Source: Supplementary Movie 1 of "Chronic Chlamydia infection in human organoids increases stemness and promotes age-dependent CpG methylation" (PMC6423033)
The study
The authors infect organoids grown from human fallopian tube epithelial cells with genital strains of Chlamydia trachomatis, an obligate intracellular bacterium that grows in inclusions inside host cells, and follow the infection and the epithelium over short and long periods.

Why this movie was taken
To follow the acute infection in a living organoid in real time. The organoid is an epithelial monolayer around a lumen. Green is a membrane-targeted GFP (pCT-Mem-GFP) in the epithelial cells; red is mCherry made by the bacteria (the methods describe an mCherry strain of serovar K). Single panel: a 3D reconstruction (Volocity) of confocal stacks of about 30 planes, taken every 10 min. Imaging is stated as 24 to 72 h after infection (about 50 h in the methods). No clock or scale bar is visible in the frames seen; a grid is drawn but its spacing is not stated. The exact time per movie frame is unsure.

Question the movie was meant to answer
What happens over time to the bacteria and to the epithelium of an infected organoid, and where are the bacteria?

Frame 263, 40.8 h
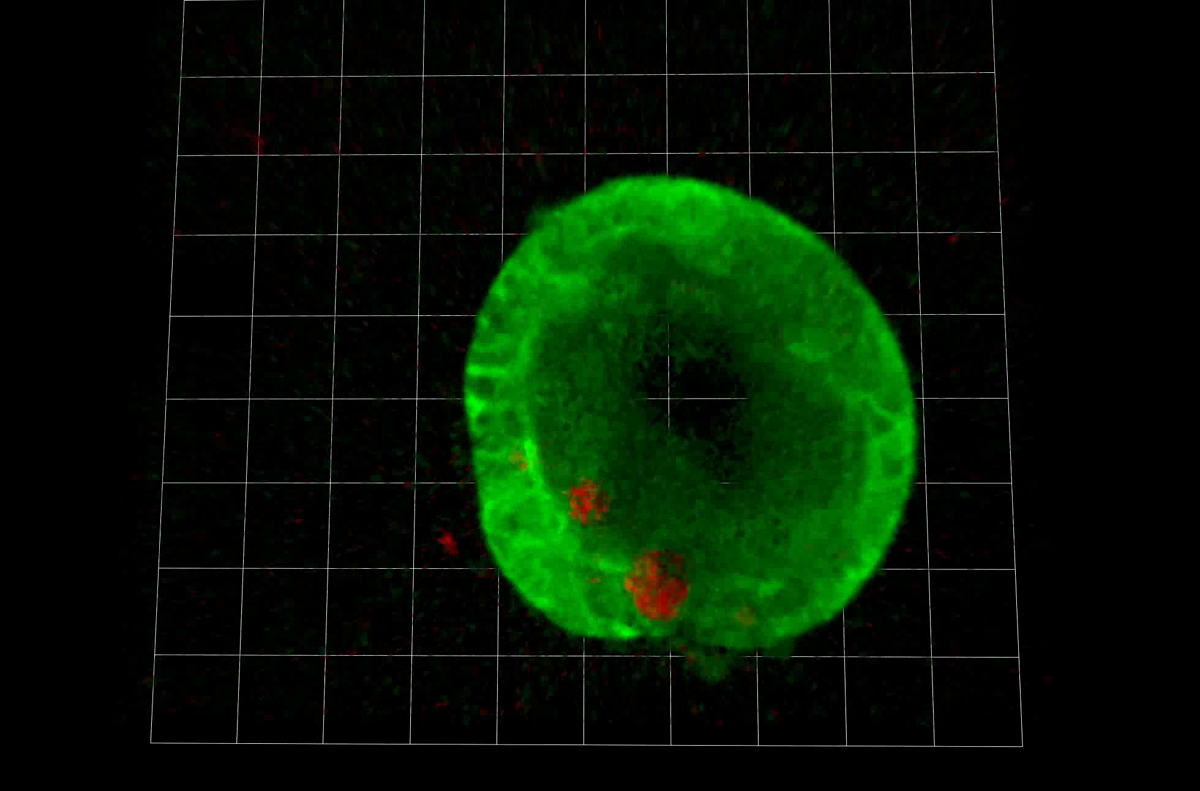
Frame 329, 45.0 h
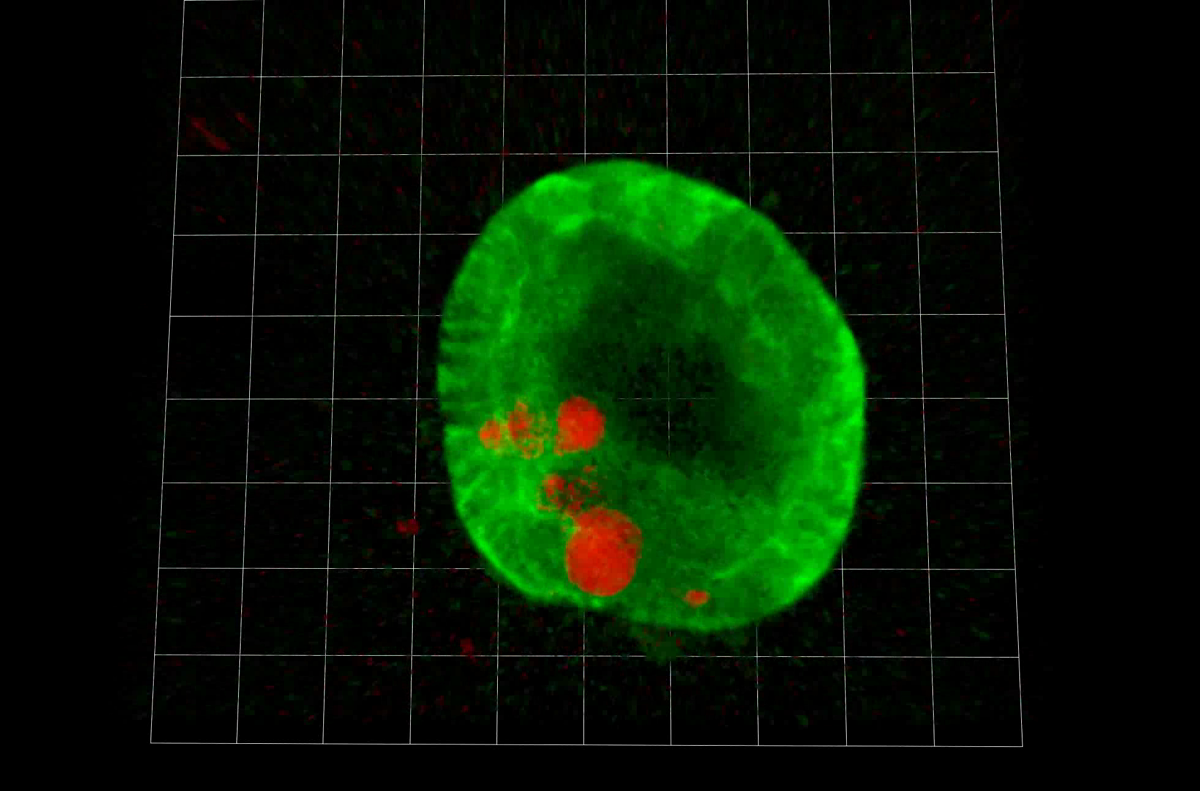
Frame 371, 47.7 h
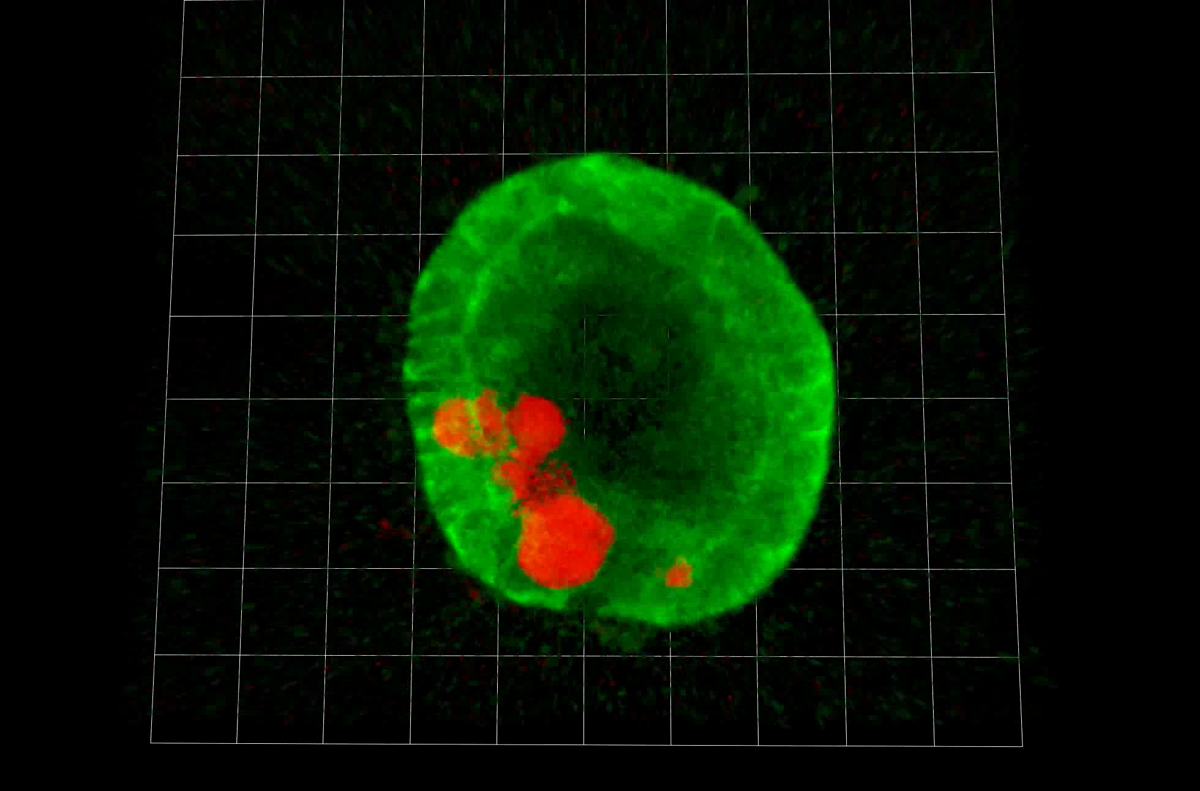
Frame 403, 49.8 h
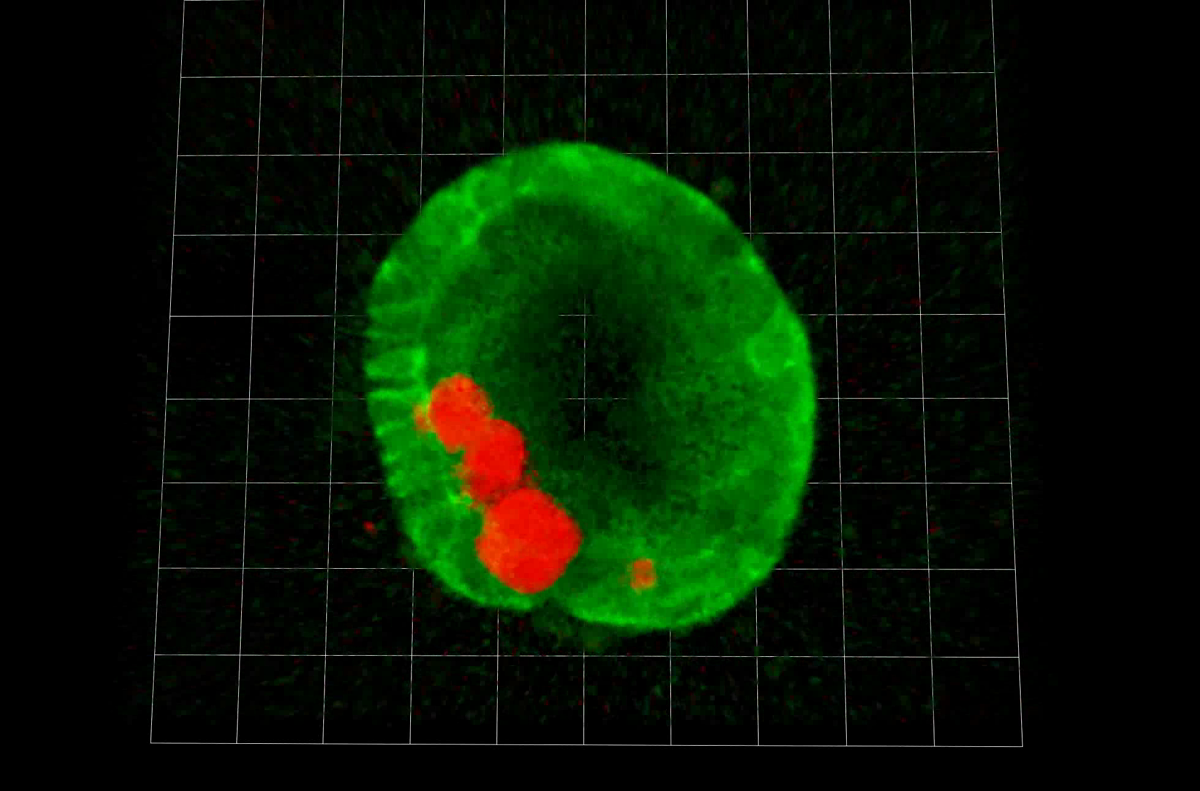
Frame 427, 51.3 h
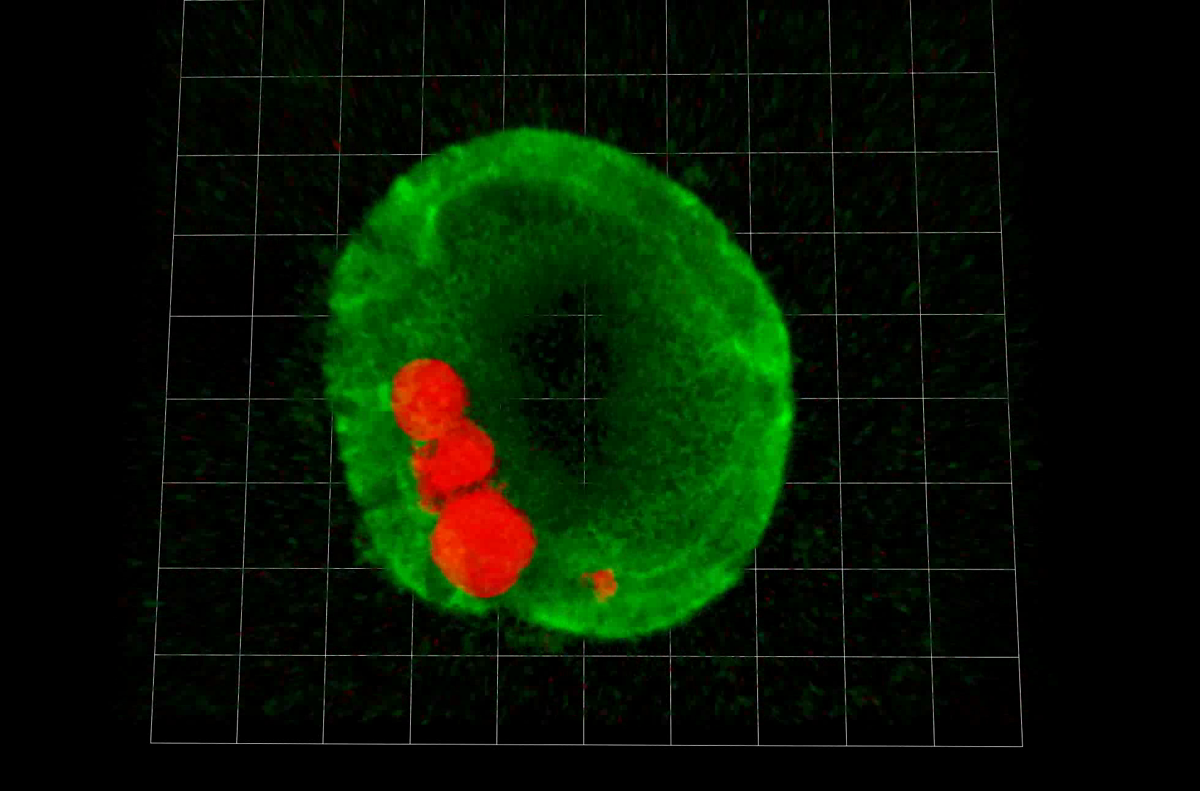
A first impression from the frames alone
Bacteria keep multiplying for hours after their host or inclusion has moved to the luminal side. Seen: at about 41.4 h the second inclusion shifts most of its width toward the lumen. It sits beyond the GFP luminal border at 41.8-45 h, while its mCherry rounds up, brightens and widens until about 48-50 h. Inference: if this was a real apical displacement, the infected cell left the wall early but stayed alive and attached, and supported growth instead of being discarded spent. Apical expulsion would then not end growth, and could place a productive host in the lumen. The later jump of the largest body (56.5 h) came at the plateau, with no growth afterwards, so the stage at displacement may set the outcome. The projection cannot exclude a wall position above or below the visible border.

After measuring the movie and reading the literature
Chlamydia cluster lurches inward and keeps growing
In one infected fallopian tube organoid, one pocket of Chlamydia lurched about 10 micrometres inward in a single time step and its red signal kept growing for about six hours, but this single-view movie cannot tell whether it had left the cell wall or was still in it.

The test that would settle this, orthogonal sections through the inclusion, cannot be run on the single rendered view available. What follows rests on one organoid. Of three bodies that moved inward, one at least doubled its red signal afterwards.

Chlamydia grows only inside host cells, so whether an inclusion pushed into the lumen can still grow matters for what expulsion achieves. The first reader proposed that one did.

The time base needed correcting. Stamped stills in Fig. 1c match frames 395, 437, 535 and 575, giving 5 min per frame and about 62 h in all. The jump falls 22 h 40 min into imaging.

In one 10-min step the second inclusion moves 37.8 px, about 10 um, ten times its usual step, while its large neighbour and an outside speck stay almost put. Over the next 6.3 h its projected area rises from about 2000 to 3270 px and its integrated red 2.6-fold; speck and background do not rise. Later unmasking may add some brightness, but the first doubling happened while green over the body rose. Two bodies that did not jump over the same period grew faster. After about frame 375 it overlaps a fourth body, so later size is not its own.

Where it lay is unresolved. Before the jump it was already luminal to the brightest wall band. Green over it fell at the jump, was above its starting level an hour later, and fell below it again by frames 347-367 (42, 24, 57, 65, 44, 32). A clear expulsion, the largest body at frame 507, shows a drop from 35-40 to zero for good. That favours a bulging or shifting cell still joined to the wall. Against it, most of the inward shift persisted for hours, the still at 32:50 puts the body at the luminal face, and the largest body had green as low as 21-26 before it left, so green is a weak gauge. I put the in-wall or joined reading at 55% and true displacement of a live host at 25%.

The largest body's lack of later growth is no contrast: it was at plateau before it moved. The third body gained 20-30% in area. The reader's idea that stage at displacement sets the outcome is therefore untested.

Cause, host survival and bacterial division are untested. The paper reports growth, stepwise extrusion and bursting, and leaves host fate open; its stills begin after this event. Shedding of live, productive infected cells is known for enterovirus. What is left as new is the order of events in one inclusion.

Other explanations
1. True apical displacement of a live, attached infected cell that supported growth (the reader's view), about 25%. For: abrupt I2-only move that largely persists, growth after it, luminal-face position at 32:50. Against: green cover returns for about 3 h; no published section between 22:40 and 32:30.
2. I2 rotated or slid within its cell or a curved wall during local rearrangement, about 13%. For: I1 changes shape at 265-273 and the wall reshapes. Against: neither I1 nor the speck moves comparably. Overlaps the main reading.
3. Brightening is mainly unmasking or mCherry maturation, about 6%. For: rendering is non-linear, and from 299-323 to 347-367 mean red rises (121 to 151) as core green falls (65 to 32). Against: from 259-271 to 299-323 integrated red doubles (148k to 301k) while core green rises (42 to 65), and area grows.
4. Gain, splice or drift, under 1%.

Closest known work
Nearest opened: PMC6423033 (source), same movie: growth, stepwise expulsion and bursting. Left as new: only the order of events for one body, an inward jump before most of its growth. PMC10066035 (opened, passages): live enterovirus-infected cells are apically extruded from human colon organoids, hold infectious virus and start new infections; a virus, and no growth after extrusion followed in the passages read. PMC7456808 (opened, passages): mCherry C. trachomatis completes its cycle in mouse endometrial organoids, ruptured inclusions mentioned beyond 48 h; no timing of displacement in the passages read. PMC5854415 (opened, passages): extrusion as an end-of-cycle exit; HeLa cells. PMC11998495 (abstract only): measles-infected airway cells shed apically by S1P signalling rather than cell death. PMC1045629 and PMC2040915 (oviduct organ culture; host cell exit) were tried but are not in the open collection.

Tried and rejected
Gain (speck and red background do not rise), drift or splice (neighbour and speck stay put), saturation (almost no pixels): checks. I2's slope before versus after the jump (0.41 versus 0.285 per h) was not read as slowing, because I1, which did not jump, also changed (-0.07 to 0.45). Slower growth of I2 than I1 and I5 was not read as a cost (n=1). No green rim proving a host cell could be resolved. The reader's contrast with the largest body was dropped: its area was level (about 7900-8900 px) from frame 397 to 504, before it moved. My first draft called the green return decisive; the later fall to 32 and the persistent depth shift weaken it, so I lowered that reading.

